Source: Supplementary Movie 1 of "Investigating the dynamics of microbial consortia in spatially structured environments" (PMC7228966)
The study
The authors build a microfluidic device that holds two bacterial strains in separate growth chambers a set distance apart, and test how spacing affects gene expression and growth.

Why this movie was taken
It tests signalling under a periodic input. Sender E. coli (left chamber of each pair) carry arabinose-inducible LuxI, which makes the diffusible signal AHL, fused transcriptionally to GFP (green). Receiver E. coli (right chamber) carry LuxR and an AHL-responsive RFP reporter (red). Fluorescence is overlaid on phase contrast. The four panels show chambers 25, 50, 100 and 250 µm apart, joined by a pillar-filled interaction channel that molecules but not cells can cross; the middle of the two longest channels is cut out of the picture. Cells grow at 37 °C in flowing LB with aTc; after the marked media switch, sender medium alternates between 0% and 0.1% arabinose (2 h period, according to the main text). Images every 7 min; printed clock (read as h:min) 00:00 to 29:45. The switch mark on the time bar seems later than the paper's tabulated time. Scale bar 5 µm.

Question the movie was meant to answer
How do green and red fluorescence behave over time under alternating arabinose, and does distance between the strains matter?

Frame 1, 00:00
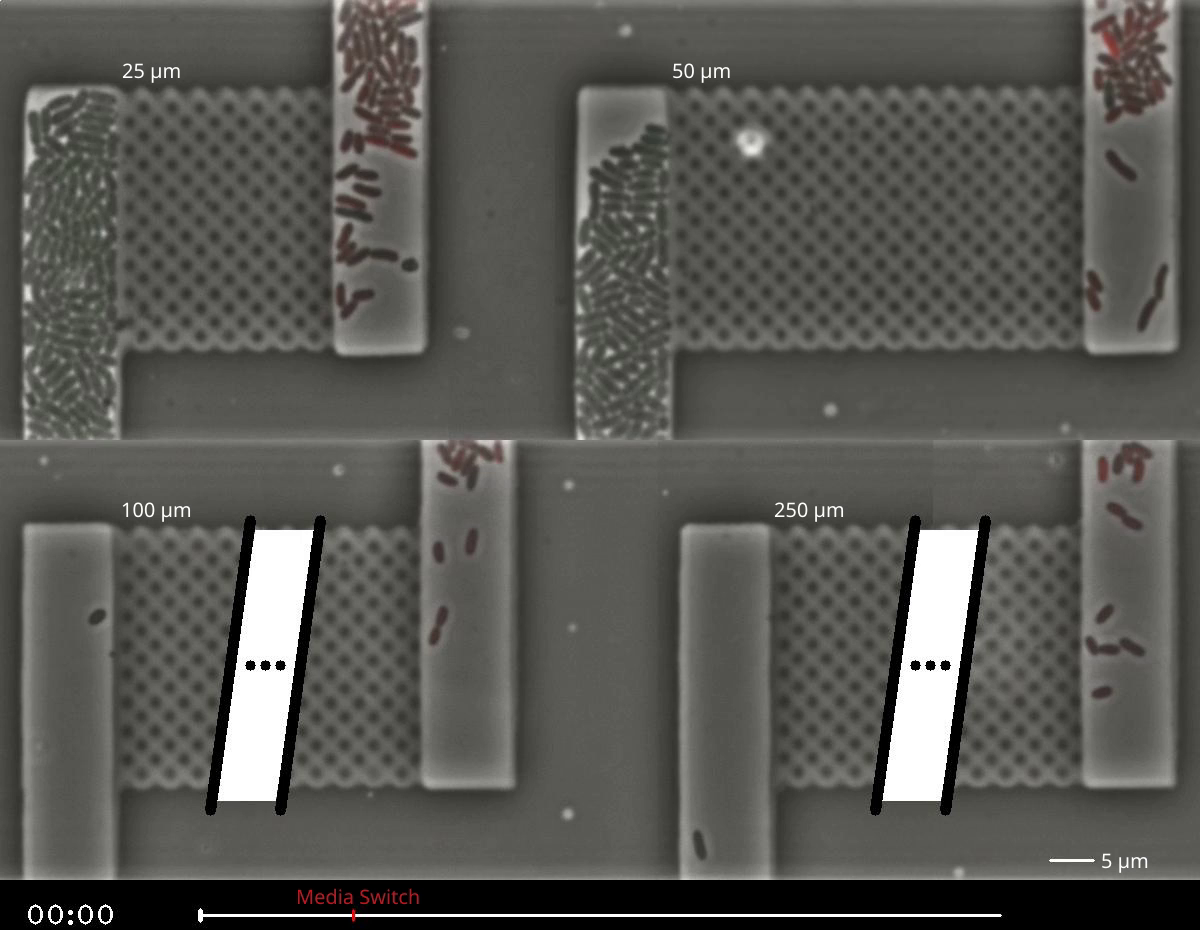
Two engineered E. coli populations share one diffusible signal here. In the senders, arabinose should switch on LuxI and GFP together; LuxI makes AHL, which crosses membranes and diffuses between the pillars to the receivers, where it binds LuxR and activates RFP. Small signals typically cross 25–250 µm in seconds to minutes (AHL diffuses at roughly 100–1000 µm²/s [PMC4726700]), so spacing probably matters more for how much AHL arrives than for when. RFP, if stable, fades mainly as growth dilutes it, so receivers may smooth a 2 h arabinose rhythm. The experiment asks whether those pulses get through, and at what distance.

The circuit now looks uninduced and the colonies are still filling. Senders are packed at 25 µm, nearly so at 50 µm, but only one cell is visible in each of the 100 and 250 µm chambers, so distance is initially confounded with sender number. The lone senders show no GFP and the packed ones only a trace, as expected before arabinose; that trace could be leak or protein from pre-culture. Receivers are crowded toward the open end of their chambers and sparse toward the closed end. Most carry faint, uneven RFP at every distance, even opposite a lone sender, which suggests promoter leak or protein carried over from pre-culture rather than local signalling. One rounded cell without obvious RFP in the 25 µm receiver chamber may be unhealthy.

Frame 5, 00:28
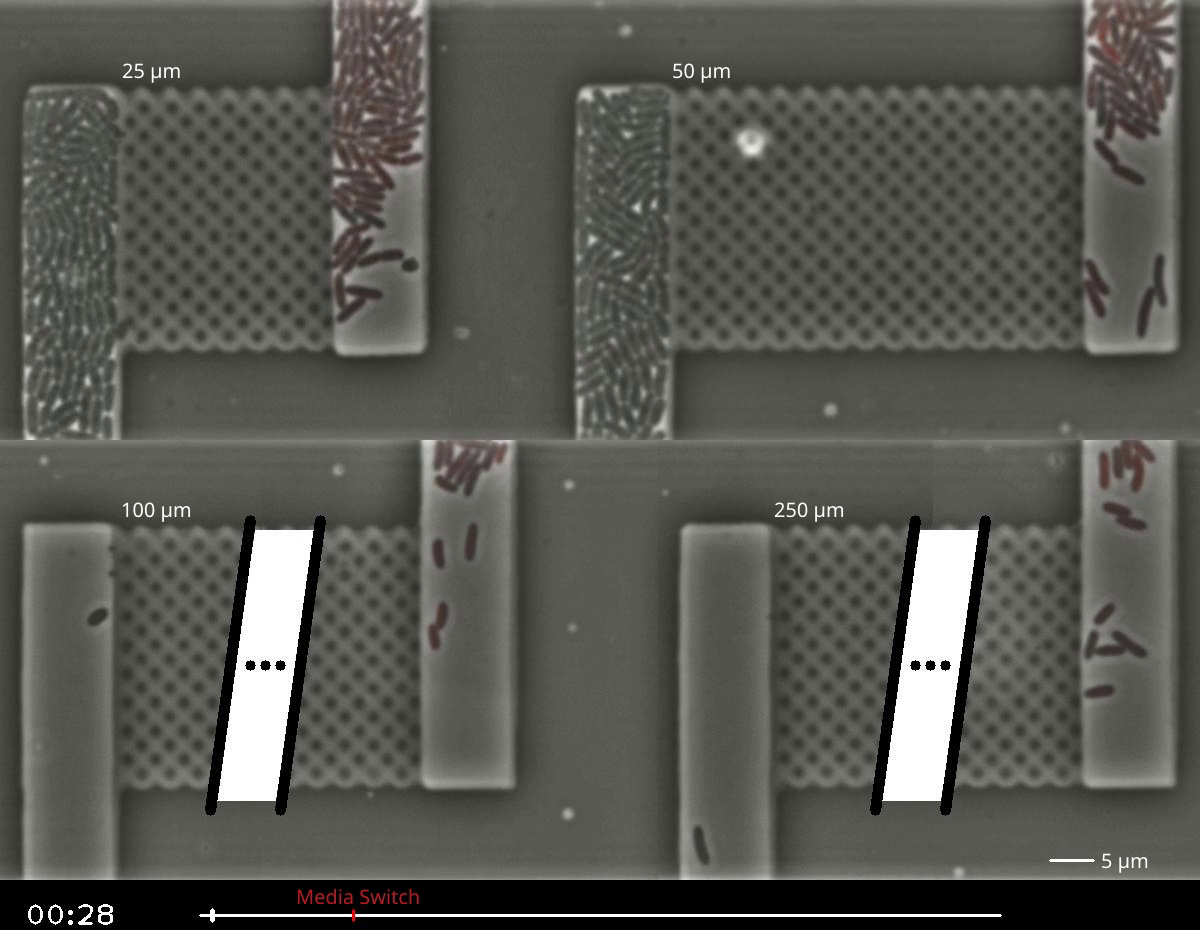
Both strains are simply growing, and the communication circuit still looks idle before the media switch. The 50 µm senders have pushed their front into the empty closed end and almost filled it, while the 25 µm senders have closed their last corner gaps. Neighbouring rods now lie in aligned patches, as growing rods do when packed. With the closed end full, further growth must push cells out through the open end, which should hold sender number roughly steady. The 25 µm receivers are also advancing toward their closed end.

Sparse cells have lengthened, including the lone senders at 100 and 250 µm, so those are alive, but neither has visibly divided and the sender imbalance remains. The rounded receiver has not grown, supporting the idea that it is unhealthy.

Senders have no more than the initial trace of GFP. Receivers keep faint RFP at every distance, but each cell holds slightly less, and the brightest 50 µm patch looks duller, probably through dilution by growth, although cells leaving view could contribute.

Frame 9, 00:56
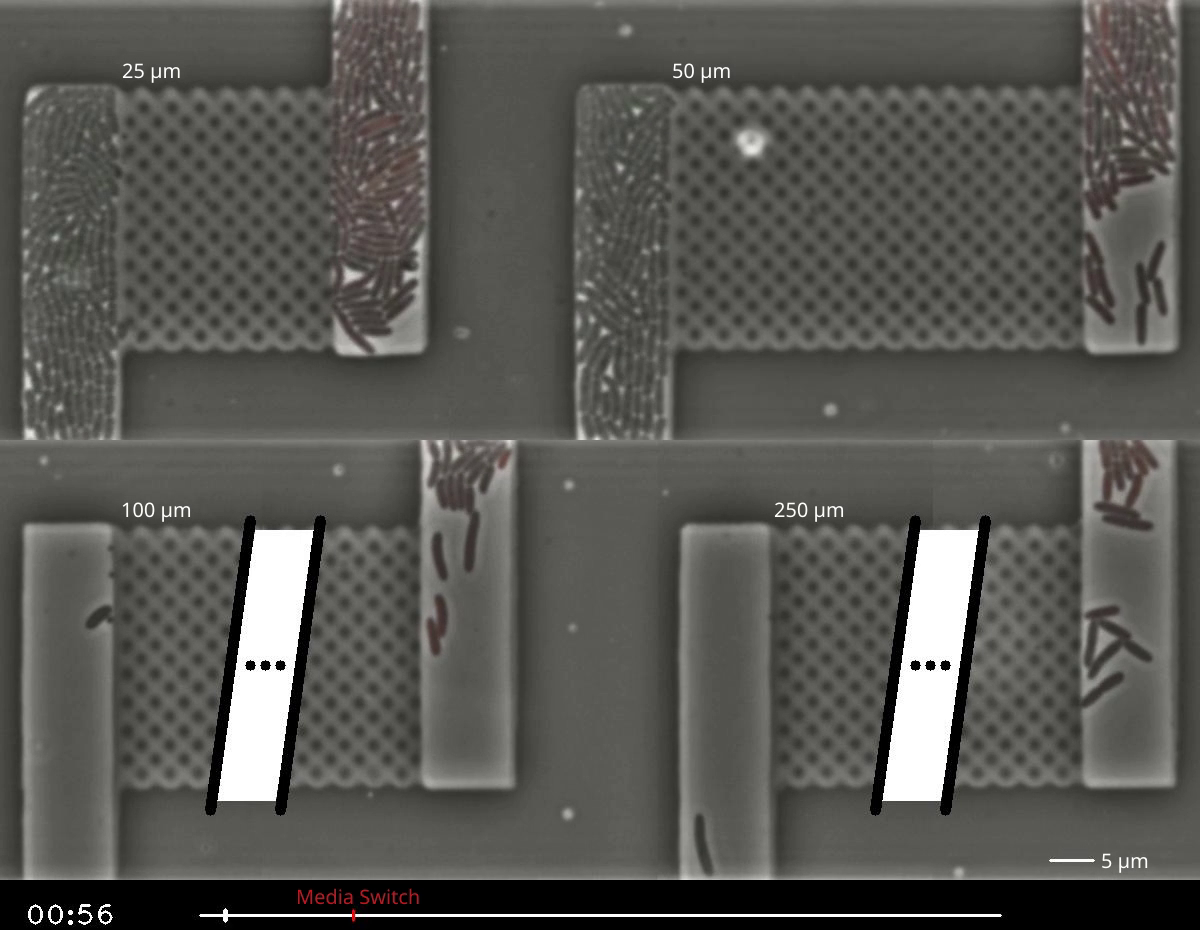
Growth still dominates, and the circuit shows no response: even the trace of GFP in the packed senders has almost gone, so it was probably inherited rather than a steady leak. The 25 µm receivers have pushed into their closed end and nearly filled it, hemming in the rounded cell, which still has not grown. The 50 µm receiver front is also advancing, while the few cells beyond it lengthen and appear to divide.

The isolated 250 µm receivers are now longer and have lost much of their faint RFP. Since the start their combined area has about doubled while RFP per cell has fallen to roughly 40%, close to what dilution of an inherited, stable protein predicts. A steady promoter leak should have held its level, although falling expression could contribute. RFP remains more evident in the crowded colonies, but unevenly, so this is not evidence of AHL signalling.

Both lone senders keep elongating as single rods. The 100 µm sender has grown until one pole touches the pillar wall beside a small particle that does not grow, and it shows no sign of division. Sender number therefore remains very unequal between distances.

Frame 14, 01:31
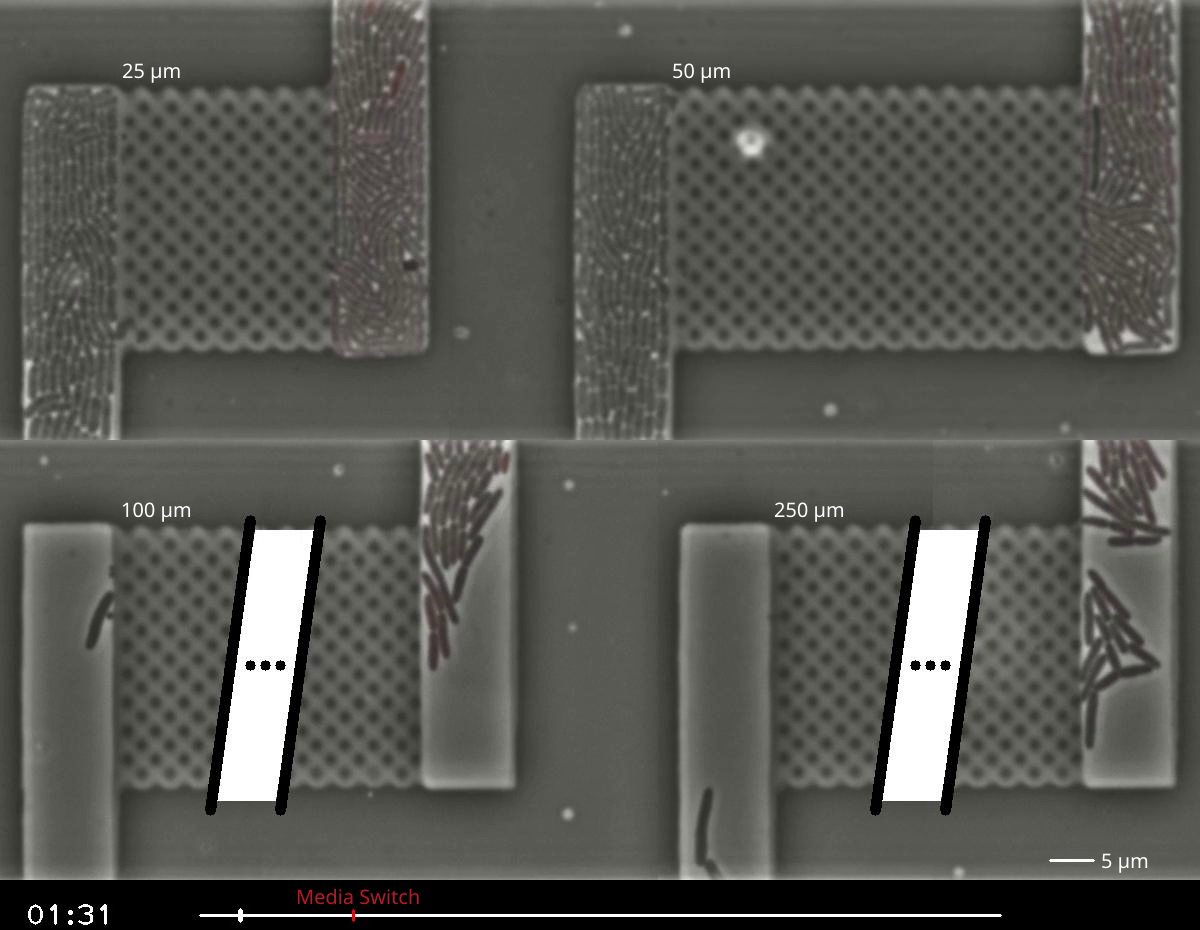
Growth is still the main process, and it now sets where sender and receiver tissue exists before any signal is sent. The 25 µm receivers finish filling their closed end early in the interval and lock into aligned patches around the rounded cell, which still has not grown. The 50 µm receivers then almost close their gap, as the advancing front merges with the multiplying cells beyond it. The isolated 250 µm receivers have roughly doubled in number, and the 100 µm front is extending too.

RFP per cell falls by about a third to a half in the receivers at all four distances while they expand, which fits dilution of inherited reporter regardless of the sender opposite, although tighter packing also changes cell contrast and could exaggerate the drop. A few cells stay brighter, so expression or inheritance differs between neighbours.

The 250 µm sender has divided, and one daughter is now partly out of view. The 100 µm sender has lengthened greatly along the pillar wall but is still a single rod with no visible septum. Both may be founding colonies, but far behind the packed senders. No GFP is visible.

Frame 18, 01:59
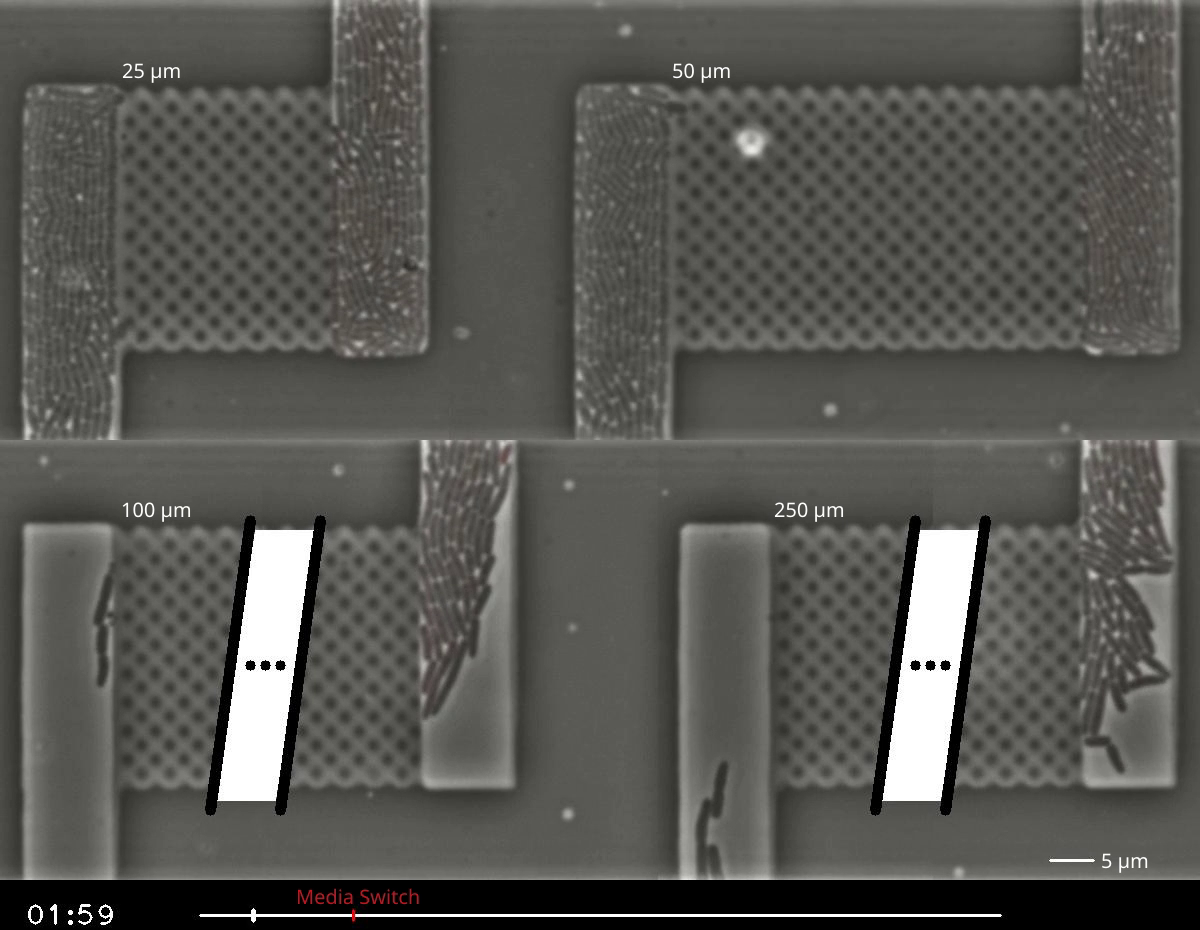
The crowded receivers now behave as a growth-driven conveyor: with the closed end sealed, each new cell volume pushes neighbours toward the open end. The 50 µm receivers close their last gaps early in the interval, and a long, dark receiver beside the pillar-side wall is then carried some 15 µm outward. The brightest RFP cells at 25 µm move the same way and leave view, so export as well as dilution contributes to the fading. The packed colonies therefore replace their inherited reporter, which should help set how long any later response stays visible.

The 250 µm receivers multiply until their two groups meet, and their leading cell appears to divide near the closed end. The 100 µm front advances about 5 µm along the pillar-side wall.

The 100 and 250 µm senders have become short chains of about three or four visible cells, confirming that both lineages are dividing, though their source remains tiny. No sender shows clear GFP, and receiver RFP does not rise.

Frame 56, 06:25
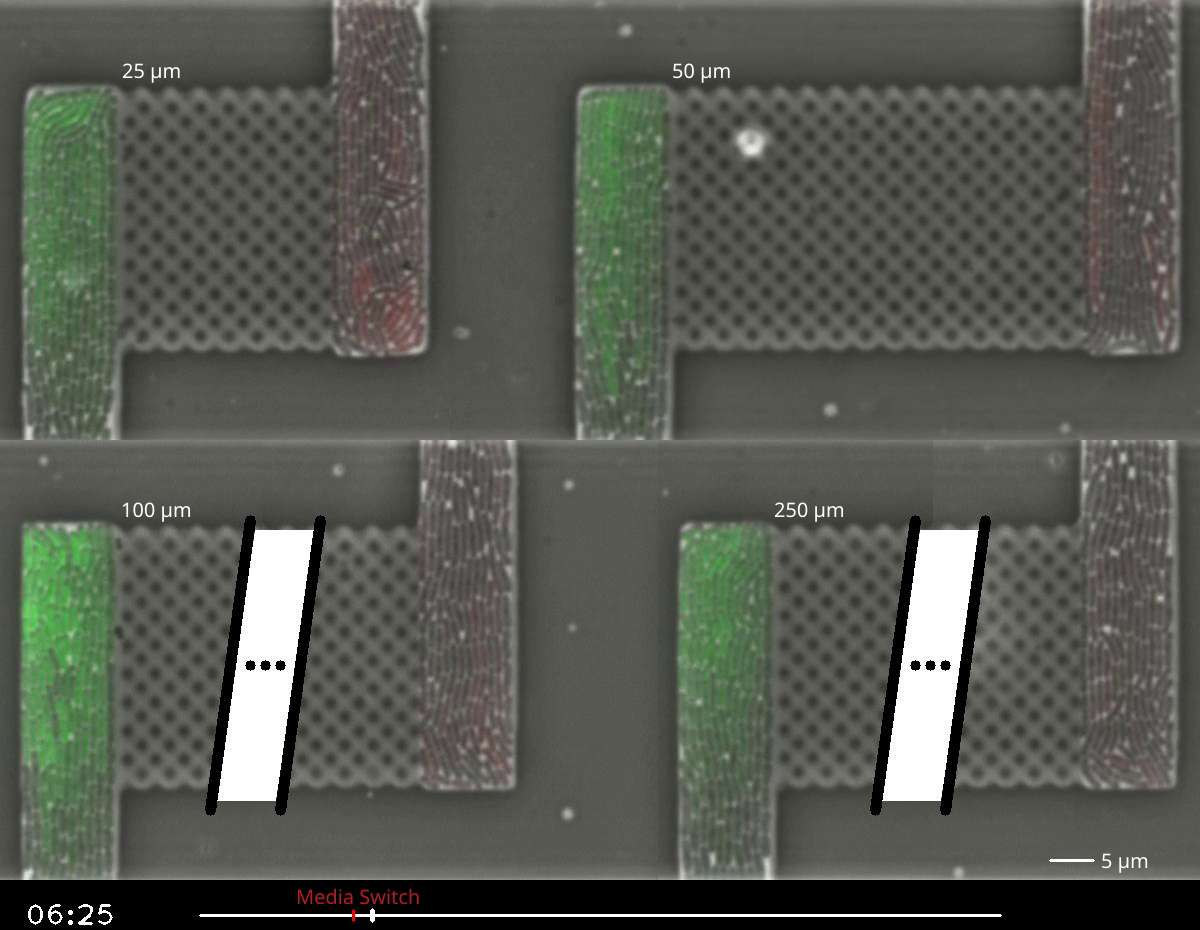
Senders have switched on the arabinose promoter, and receivers are beginning to answer. First, the lone lineages at 100 and 250 µm filled their chambers by about 04:33, removing the gross sender imbalance. By then receiver RFP had nearly vanished at every distance, which supports carry-over over strong leak.

Sender GFP is first traceable at 05:43–05:50, clear in all four chambers by 05:57, and keeps rising. Because GFP must be made and mature (about 5 min for one GFP in E. coli [PMC3796512]), arabinose probably arrived before the marked switch. GFP is strongest toward the closed end, perhaps because cells there grow more slowly and dilute it less. The 100 µm senders are brightest, yet a few stay dark, so induction or construct retention varies between cells.

RFP follows about 20 min after GFP: traceable at 06:04 at 25 and 50 µm, 06:11 at 100 µm and 06:18 at 250 µm, although a weaker rise is also detected later, so this order need not be a travel delay. By 06:25 RFP is strongest in a closed-end patch at 25 µm, weaker at 50 and 100 µm and barely visible at 250 µm. This fits AHL falling with distance, because the brightest senders do not face the brightest receivers. Local AHL retention or slower growth could explain the patches.

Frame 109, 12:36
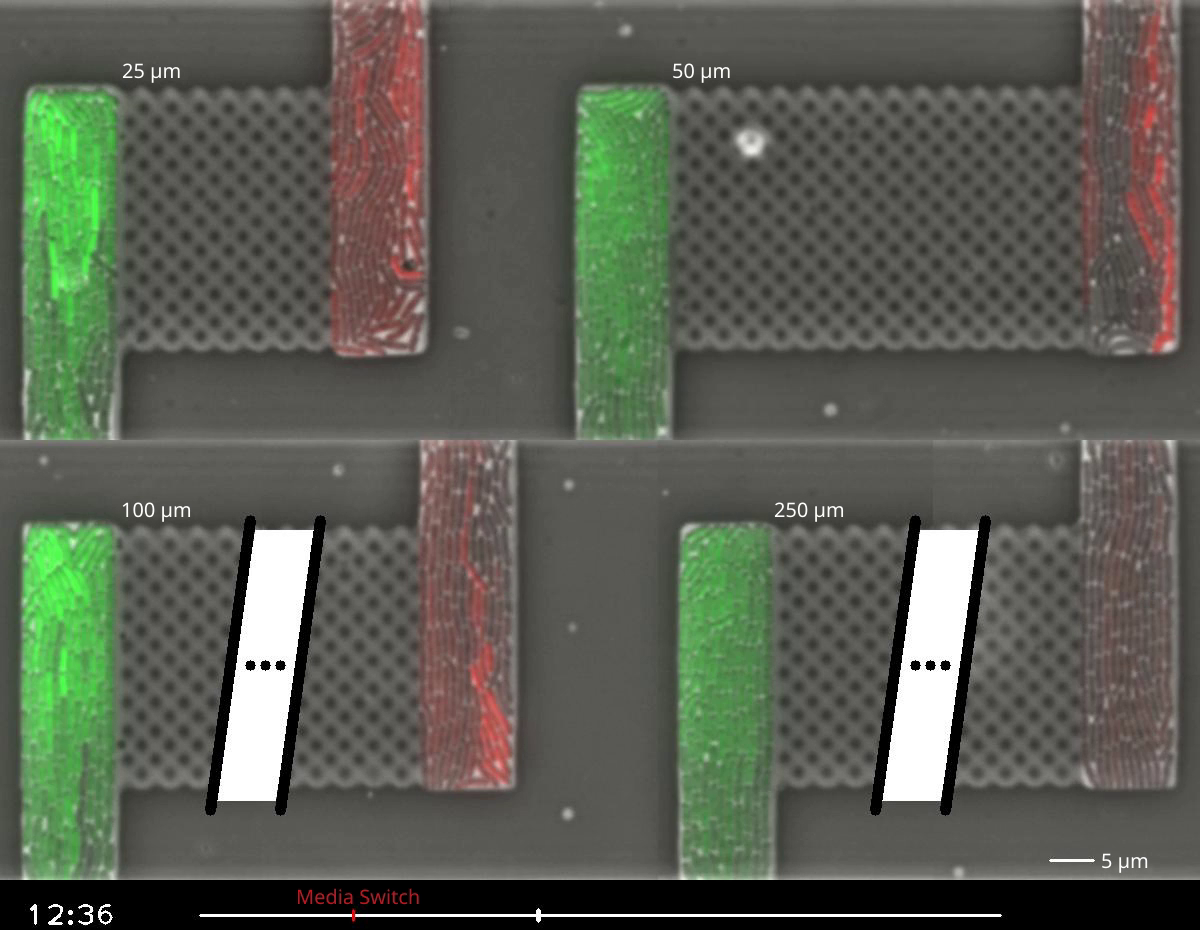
The circuit now relays the arabinose rhythm: senders pulse, and receivers follow about 20–25 min later. The response builds over the first cycles, with 25 µm RFP crests roughly doubling from 07:28 to 11:19 as sender GFP crests also rise. In the last cycle, sender GFP is high around 10:51–11:05, sinks by 11:54 and recovers by 12:36. Receiver RFP at 25 µm peaks around 11:12–11:19, then fades into a trough near 12:15 while GFP is already recovering. That lag fits time for AHL to accumulate and RFP to be made and mature. Growth and export probably clear both reporters, but too slowly to empty the cells: each loses only some 35–55% between crest and trough, so receivers smooth the rhythm little more than senders do.

RFP pulses strongly at 25 µm and only weakly at 250 µm, with similar timing, supporting distance acting mainly on AHL amount. Yet 100 µm exceeds 50 µm. The 100 µm senders carry clearly more GFP than the 50 µm ones, so they may make more AHL; and at 50 µm a dark lineage holds the middle of the column and most of the closed end, behind a thin responding file along the pillars. Long bright streaks at 50 and 100 µm persist as neighbours fade, suggesting inherited differences, perhaps in plasmid copy number or mutation. Beside the rounded cell, a trapped receiver stays bright, probably because it hardly grows.

